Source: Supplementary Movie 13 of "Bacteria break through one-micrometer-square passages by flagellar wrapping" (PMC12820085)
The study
The authors ask how bacteria with flagella at the cell pole move in very narrow spaces. Caballeronia insecticola, a gut symbiont of the bean bug Riptortus pedestris, must cross a host gut passage about 1 µm wide. They mimic it with a silicone (PDMS) device, Q-1D, with straight channels about 1 µm wide and deep.

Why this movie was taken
To compare flagellar filaments in the channels between two genotypes. Top panel: wild type (WT). Bottom panel: ΔcheA, a deletion mutant whose flagellar motor turns only counterclockwise. Cells are in liquid medium with 0.4% methylcellulose, which makes it viscous. Green is a fluorescent amine-reactive dye that labels cell body and flagellar filaments. Magenta, going by the descriptions of similar movies, is an overlay marking the channel boundaries; the dark horizontal band between is the channel. Fluorescence microscopy; each panel covers 32.9 × 5.2 µm. Each has its own clock, apparently in seconds, about 12.5 ms per frame, running to about 3.3 s.

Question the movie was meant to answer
How do the flagellar filaments and the cell body behave in the channel in each genotype?

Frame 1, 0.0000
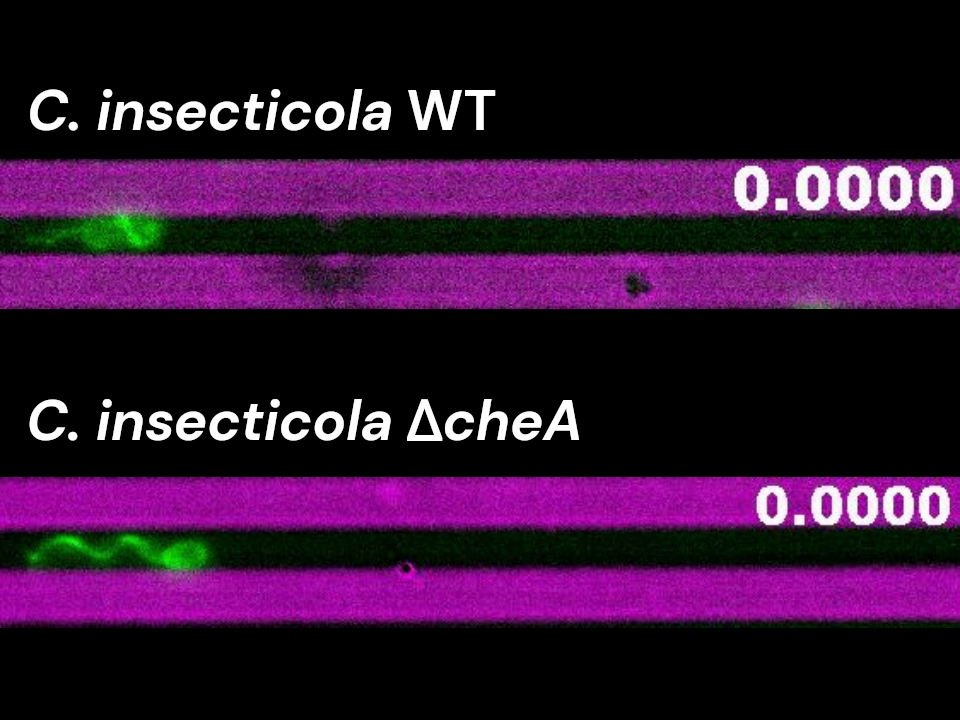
Caballeronia insecticola swims with helical flagellar filaments anchored at one cell pole, each driven by a rotary motor that can turn either way. In the usual chemotaxis pathway, the kinase CheA phosphorylates CheY, and CheY-P binding switches the motor from counterclockwise to clockwise. Counterclockwise rotation normally trails the filaments behind the body as a pusher. In this species and other polar swimmers, reversal can instead fold the filaments back around the body, so the cell advances like a screw with its flagellated pole leading. Without CheA, the motor should stay counterclockwise and this wrapped form should be rare or absent. The channel, barely wider than a cell and filled with viscous medium, tests which arrangement works when the walls are this close.

At the start, the two cells already differ. The wild-type body carries a bright oblique band across it, consistent with filaments wound around its surface, though a fainter strand still extends beyond one end, so wrapping may be partial. The ΔcheA cell holds its filaments clear of the body as an open helix about 4–5 µm long, with roughly two turns extending from one pole, as expected for the unwrapped form. One frame cannot show rotation or travel, so whether either cell is propelling itself remains open.

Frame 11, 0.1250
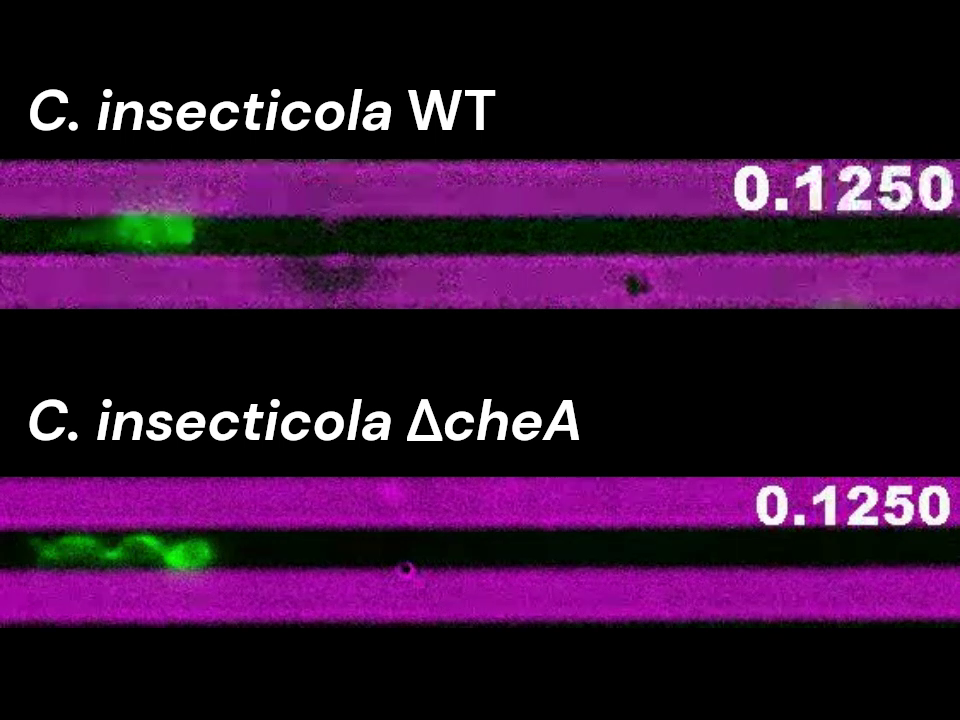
The wild-type cell is propelling itself along the channel, while the ΔcheA cell turns its filaments with almost no advance. The wild-type body moves about 1.2 µm in 0.125 s, roughly 9 µm/s, with the faint strand trailing behind. Oblique bands about 1.6 µm apart run rearward over the body at an apparent rate of about 20 per second, as expected if filaments wrapped around the body are rotating. Sampling of only about four frames per turn leaves that rate provisional. This strengthens the wrapped reading, with the strand probably being filament tips reaching past the rear, although the flagellated pole cannot be identified.

The ΔcheA helix twice blurs into what looks like two crossing strands and twice recovers a sharp wave at nearly the same phase, so its motors are probably running; the crossing is more likely a fast part of the turn smeared within one exposure than a loose bundle. Yet body and filament tips shift by only 0.1–0.3 µm. Lack of rotation therefore seems unlikely to explain its poor progress. One possibility is that a wrapped helix drives fluid through the thin gap between body and wall, whereas a trailing helix must push a nearly plugging body against wall drag.

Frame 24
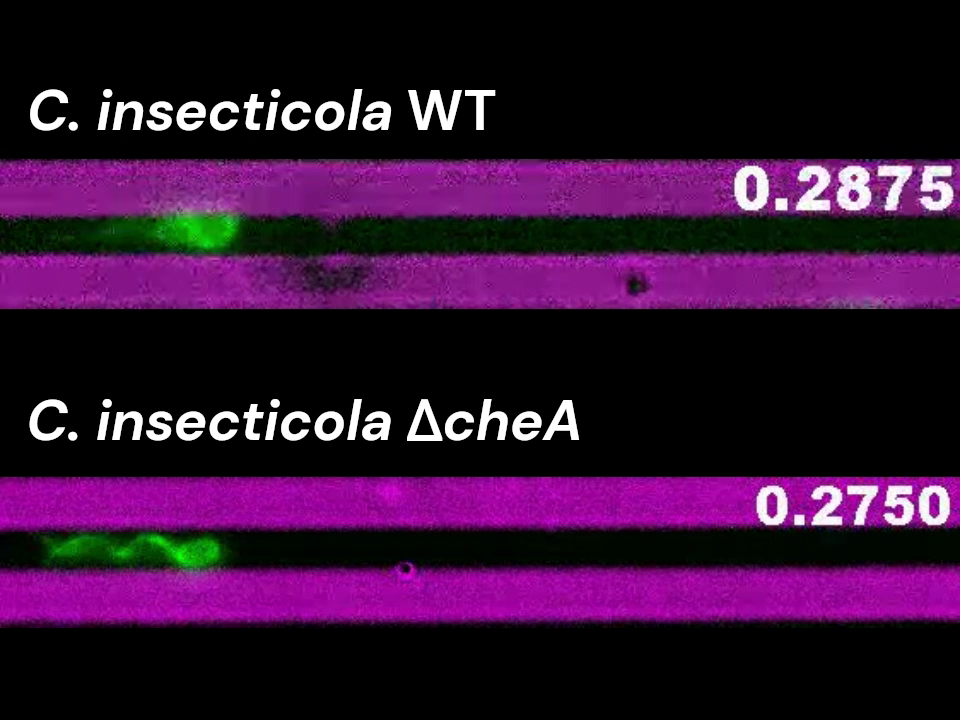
The wild-type cell keeps swimming at nearly constant speed, with no reversal or unwrapping: its front advances about 1.5 µm in 0.16 s, again about 9 µm/s. Bright patches keep crossing between the two sides of the body while running rearward at about 22 per second, as expected if wrapped filaments are turning around it, though rolling of an unevenly labelled body could contribute. The faint trailing signal travels with the cell, so it probably belongs to filament ends.

The ΔcheA body and far filament tips both shift another 0.3 µm the same way, a slow creep of about 2 µm/s. The body leads and the helix trails, consistent with counterclockwise pushing. The helix twice passes from a clear two-turn wave through overlapping strands and back to nearly the same phase without folding over the body. That recurrence fits a helix completing about two turns, quick through one part of each turn, better than filaments separating from their bundle. The mutant thus appears to convert its rotation into little forward movement here.

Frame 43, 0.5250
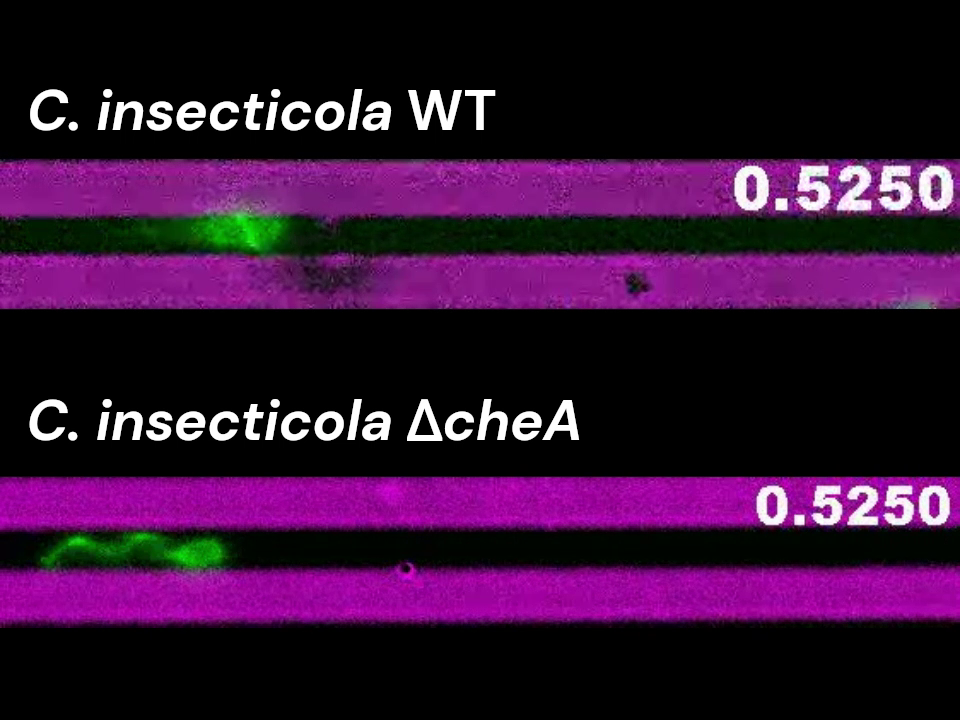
The wild-type cell keeps screwing itself forward, but its wrapped filaments turn more slowly and its speed drops with them. Its front gains about 1.5 µm in 0.24 s, at about 8 µm/s early and only 4–6 µm/s later, while the bands passing over the body fall from about 20 to about 10 per second. It neither stops, reverses nor unwraps. At this lower rate a single oblique band can be followed from frame to frame as it slides from the front half of the body toward the rear, which makes the rearward direction of the wave secure. Either a weaker motor drive or a heavier load, for instance closer wall contact, could slow the rotation. The faint strand still trails, so wrapping may not cover the full filament length.

The ΔcheA body gains only about 0.1 µm over 0.25 s, and its filament tips do not advance with it, so the creep seen before has nearly ceased. Its helix completes about two more turns, alternating between a clean two-turn wave and crossed strands, so its motors probably keep turning. Thrust from the trailing helix evidently fails to overcome resistance on the body, whether from viscous drag in the thin wall gap or from wall contact.

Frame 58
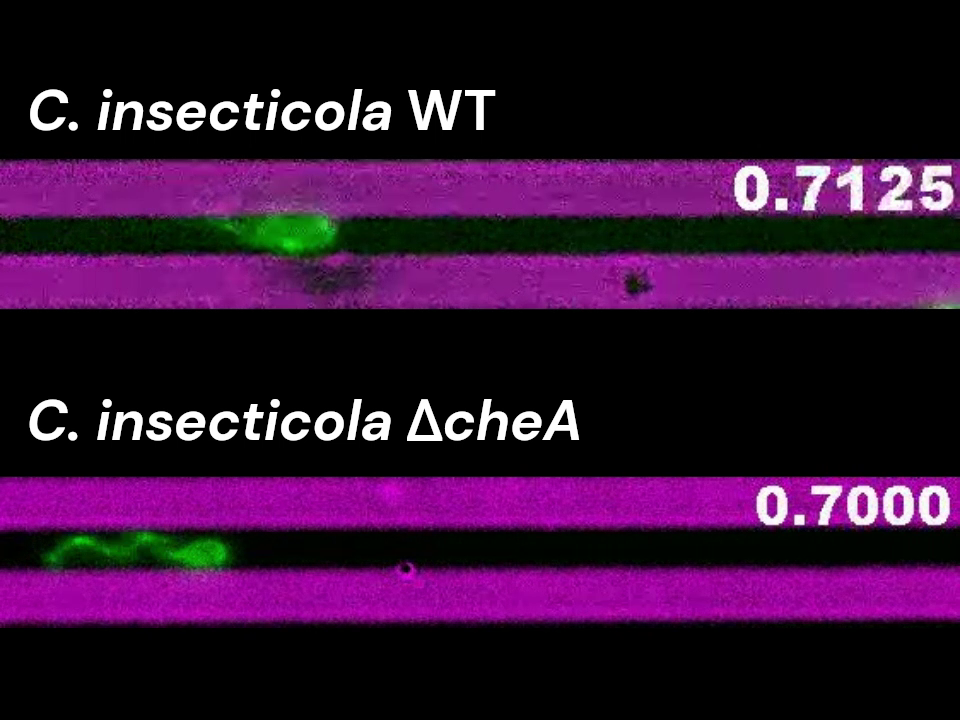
The wild-type cell regains speed as its filaments speed up, without changing its swimming form, so the earlier slowing was transient rather than the start of a stop or a motor switch. Its front advances about 1.9 µm in 0.19 s, at roughly 5 µm/s at first and 11–12 µm/s later, while the bands over the body rise from about 8 to about 26 per second. At the slow start the oblique band stays at nearly the same place along the channel for several frames while the body moves forward through it, as a corkscrew does when it slips little. At full rate the cell gains only about 0.4 µm per turn against a band spacing of 1.6 µm, so the helix then slips through the fluid. A short, slanted strand is now resolved behind the body, strengthening the case for filament ends extending past the rear.

The ΔcheA cell gains about 0.1 µm, near measurement error for this interval, but body and tips are now both 0.6–0.7 µm ahead of where they began, so a slow creep is real. Its trailing helix twice passes through crossed strands and recovers, so its motors probably keep turning with little useful propulsion.

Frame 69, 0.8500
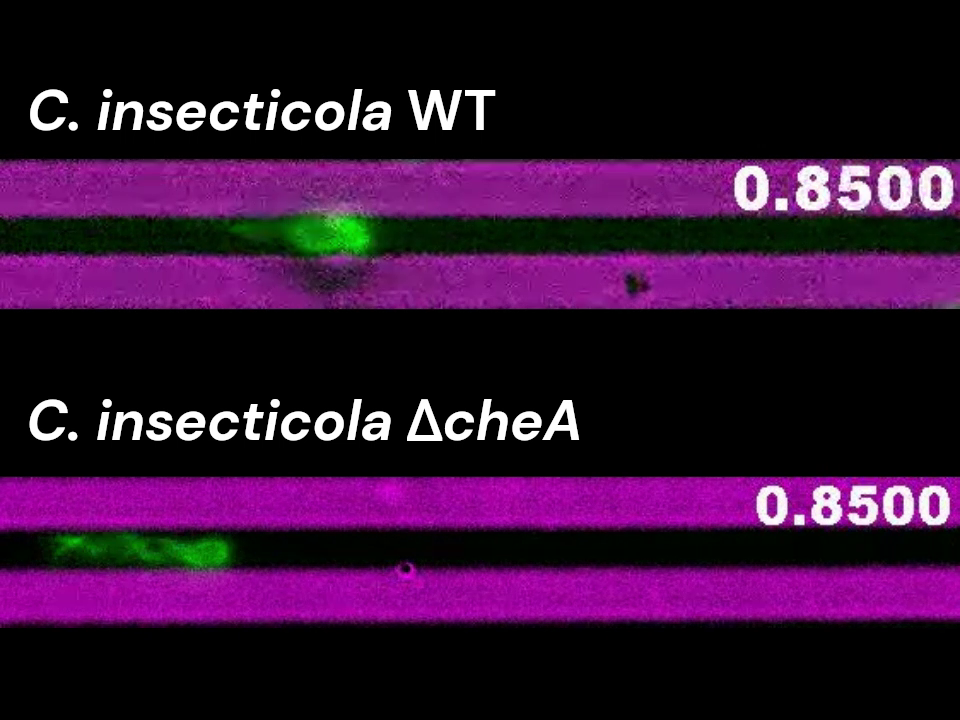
The wild-type cell continues screwing forward at a nearly even pace: its front gains about 1.2 µm in 0.14 s, roughly 9 µm/s, with no pause or unwrapping. Narrow oblique bands reappear over its front half, run rearward at about 24 per second, then merge into a brighter, more diffuse leading end. That is about three frames per turn, so single frames can look smooth although the wave is regular. The trailing strand first lies off-centre near one wall, then becomes a smooth taper closer to the midline. The filament ends behind the cell are therefore probably rotating too.

The ΔcheA body and tips gain only 0.1–0.2 µm. Its helix stays a clean two-turn wave through most of the interval, drifting slowly outward in phase, then blurs into crossed strands while still extending behind the body. A helix turning at even speed would blur equally in every exposure, so this one probably turns unevenly, lingering in one orientation and then swinging quickly round. The motor is probably running against resistance that varies within each turn, and it yields little propulsion.

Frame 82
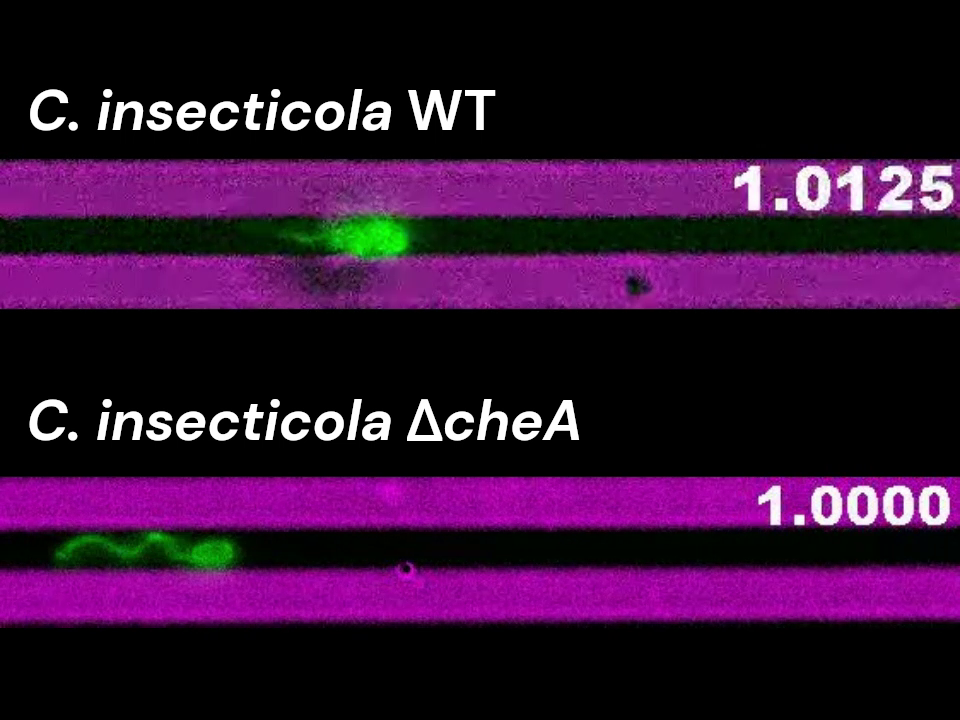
The wild-type cell keeps screwing forward in the same form, its front gaining about 1.3 µm in 0.16 s, or roughly 8 µm/s. Over the first second it has travelled about 8.5 µm without a stop, reversal or unwrapping, so its swimming form is stable on this timescale. Oblique bands separated by a dim gap keep running rearward at about 24 per second, giving way at times to a more even bright body when a frame catches an intermediate phase. A thin strand reappears behind it near the midline, probably the filament ends.

The ΔcheA cell advances 0.15–0.2 µm. Its helix passes between clean waves and a brief crossed-strand phase, then ends as a sharp wave with a pitch near 2.2 µm that spans about two-thirds of the channel width. The helix is neither visibly buckled nor compressed, so a collapsed filament probably does not explain the poor propulsion. Small forward shifts of body and tips now add up to about 0.9 µm in a second, a very slow, uneven creep rather than complete arrest.

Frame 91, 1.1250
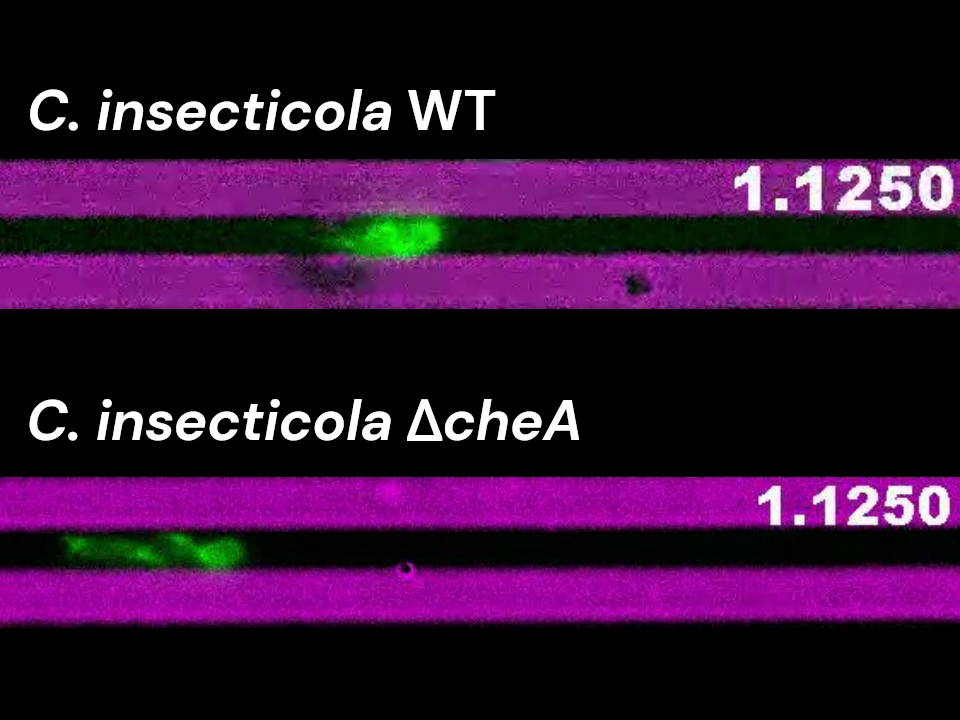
The wild-type cell keeps swimming forward in the same form, its front gaining about 1.1 µm in 0.11 s, close to 10 µm/s, without a pause or sign of unwrapping. Its label is first nearly even over the body, then resolves into slanted bright lobes with a dimmer gap between them, consistent with wrapped filaments sweeping around the surface. The narrow strand behind it becomes a fainter, broader taper, probably because the protruding filament ends also rotate or leave focus. Propulsion does not change as this strand varies, but that alone cannot show which filament segment provides the thrust.

The ΔcheA cell makes one of its faster moves: body and filament tips both shift forward by 0.2–0.3 µm, about 2 µm/s and several times the measurement error. Its helix passes from a clean wave to crossed strands, back to a clean wave, then to crossed strands again, never folding over the body. Such repeated recovery argues against lasting bundle separation and fits one to two turns of continued rotation. The trailing helix can therefore push the body forward, but only briefly and slowly.

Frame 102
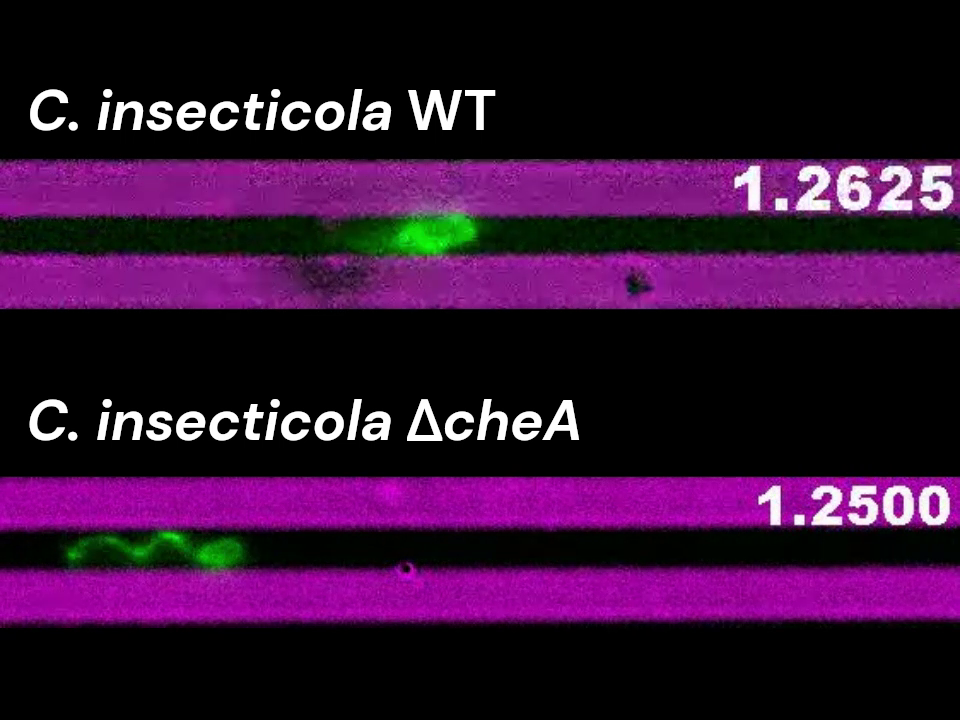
The wild-type cell keeps swimming forward in its compact form, its front gaining about 1.2 µm in 0.14 s, or 8–9 µm/s, with no stop or reversal. Its label first fills the channel width fairly evenly, then narrows into an oblique shape, with the front nearer one wall and the rear nearer the other. The narrow bands still run rearward at about 24 per second, far too fast to produce a slant that builds over many frames. Wrapped filaments therefore probably make the bands, while a tilting or slowly rolling body makes the slant. The trailing signal fades into a broad haze while speed holds, again suggesting blurred or defocused filament ends.

The ΔcheA cell shows almost no advance of body or filament tips, so its creep is not steady. Its helix goes from crossed strands to a clean wave, back to crossed strands, then to a clean two-turn wave, always behind the body. Probably continued rotation is still producing too little net thrust to move the body.

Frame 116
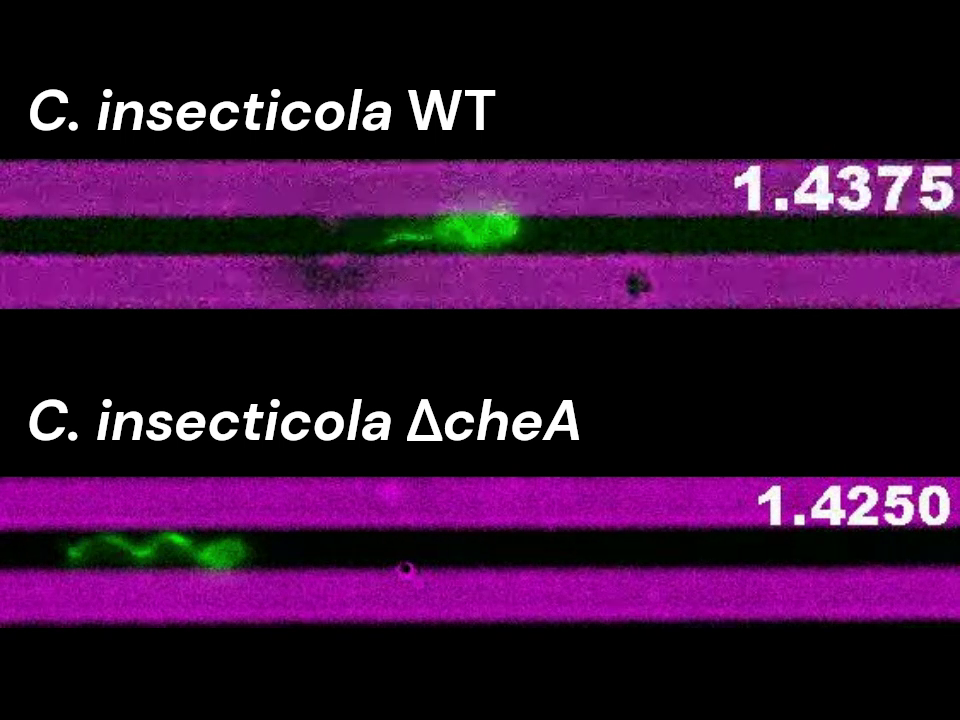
The wild-type cell keeps swimming forward at about 8 µm/s, its front gaining some 1.5 µm in 0.175 s with no stop, reversal or unwrapping. For the first half of the interval the body keeps the same slant, front nearer one wall, while label on it changes; fast-turning filaments alone would be expected to alter that slant, so a tilted body remains the likelier explanation. The body then lies more level along that wall with little loss of speed. A narrow bright band crosses its front half near the end, and a thin, slightly wavy strand about 1.5–2 µm long then sharpens behind it. The strand's return from haze supports the view that protruding filament ends persist and were blurred or out of focus.

The ΔcheA body and filament tips move no more than about 0.1 µm. Its helix twice blurs into crossed strands and recovers a clean two-turn wave close to its starting phase, about two turns in 0.175 s. Lingering at one phase and hurrying through the rest fits rotation that is slowed at one point of each turn, perhaps by wall contact, with little net propulsion.

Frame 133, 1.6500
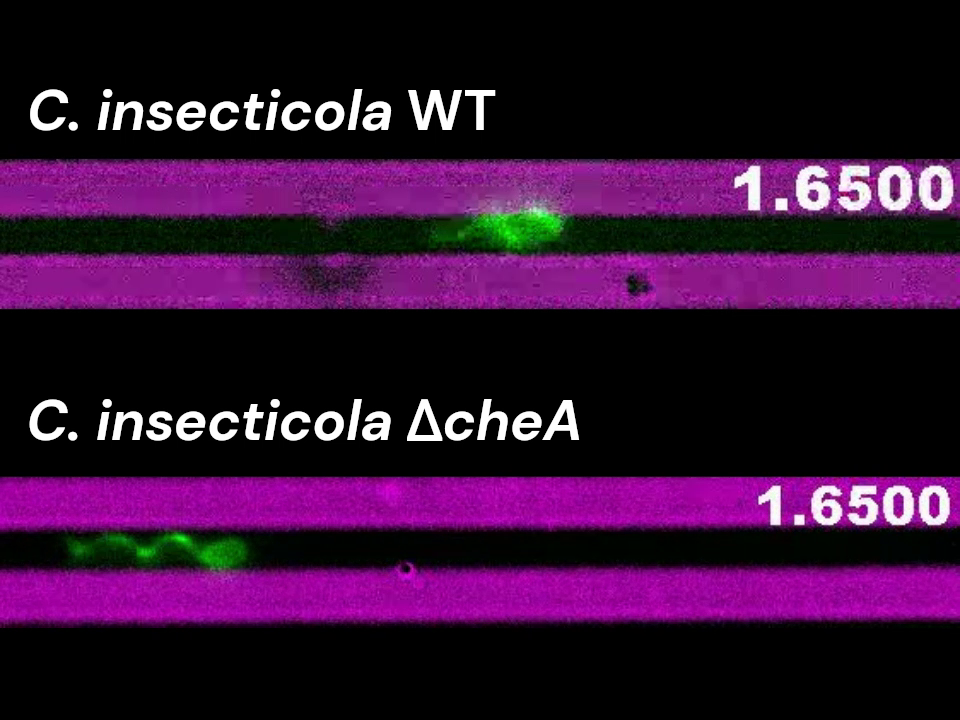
The wild-type cell keeps screwing forward in its compact form, its front gaining about 1.5 µm in 0.21 s, or roughly 7 µm/s, without reversing or unwrapping. Its label passes from V-shaped bands to a smooth, slanted taper, then back to distinct oblique bands. It ends as a zigzag touching one wall, the other, then the first again along the body. A rigid, tilted body alone would not give that pattern, so although the slant may be partly body wobble, wrapped helical filaments again look like the source of the bands. The trailing strand blurs into the taper, re-emerges as a thin line, then swings toward the opposite wall and fades, as rotating filament ends probably would.

The ΔcheA body does not measurably advance. Its helix blurs into crossed strands and recovers three times, ending as a clean two-turn wave, always behind the body. Three turns in 0.21 s, about 13 per second, bring no progress, so its motors probably keep turning without overcoming the resistance to forward movement.

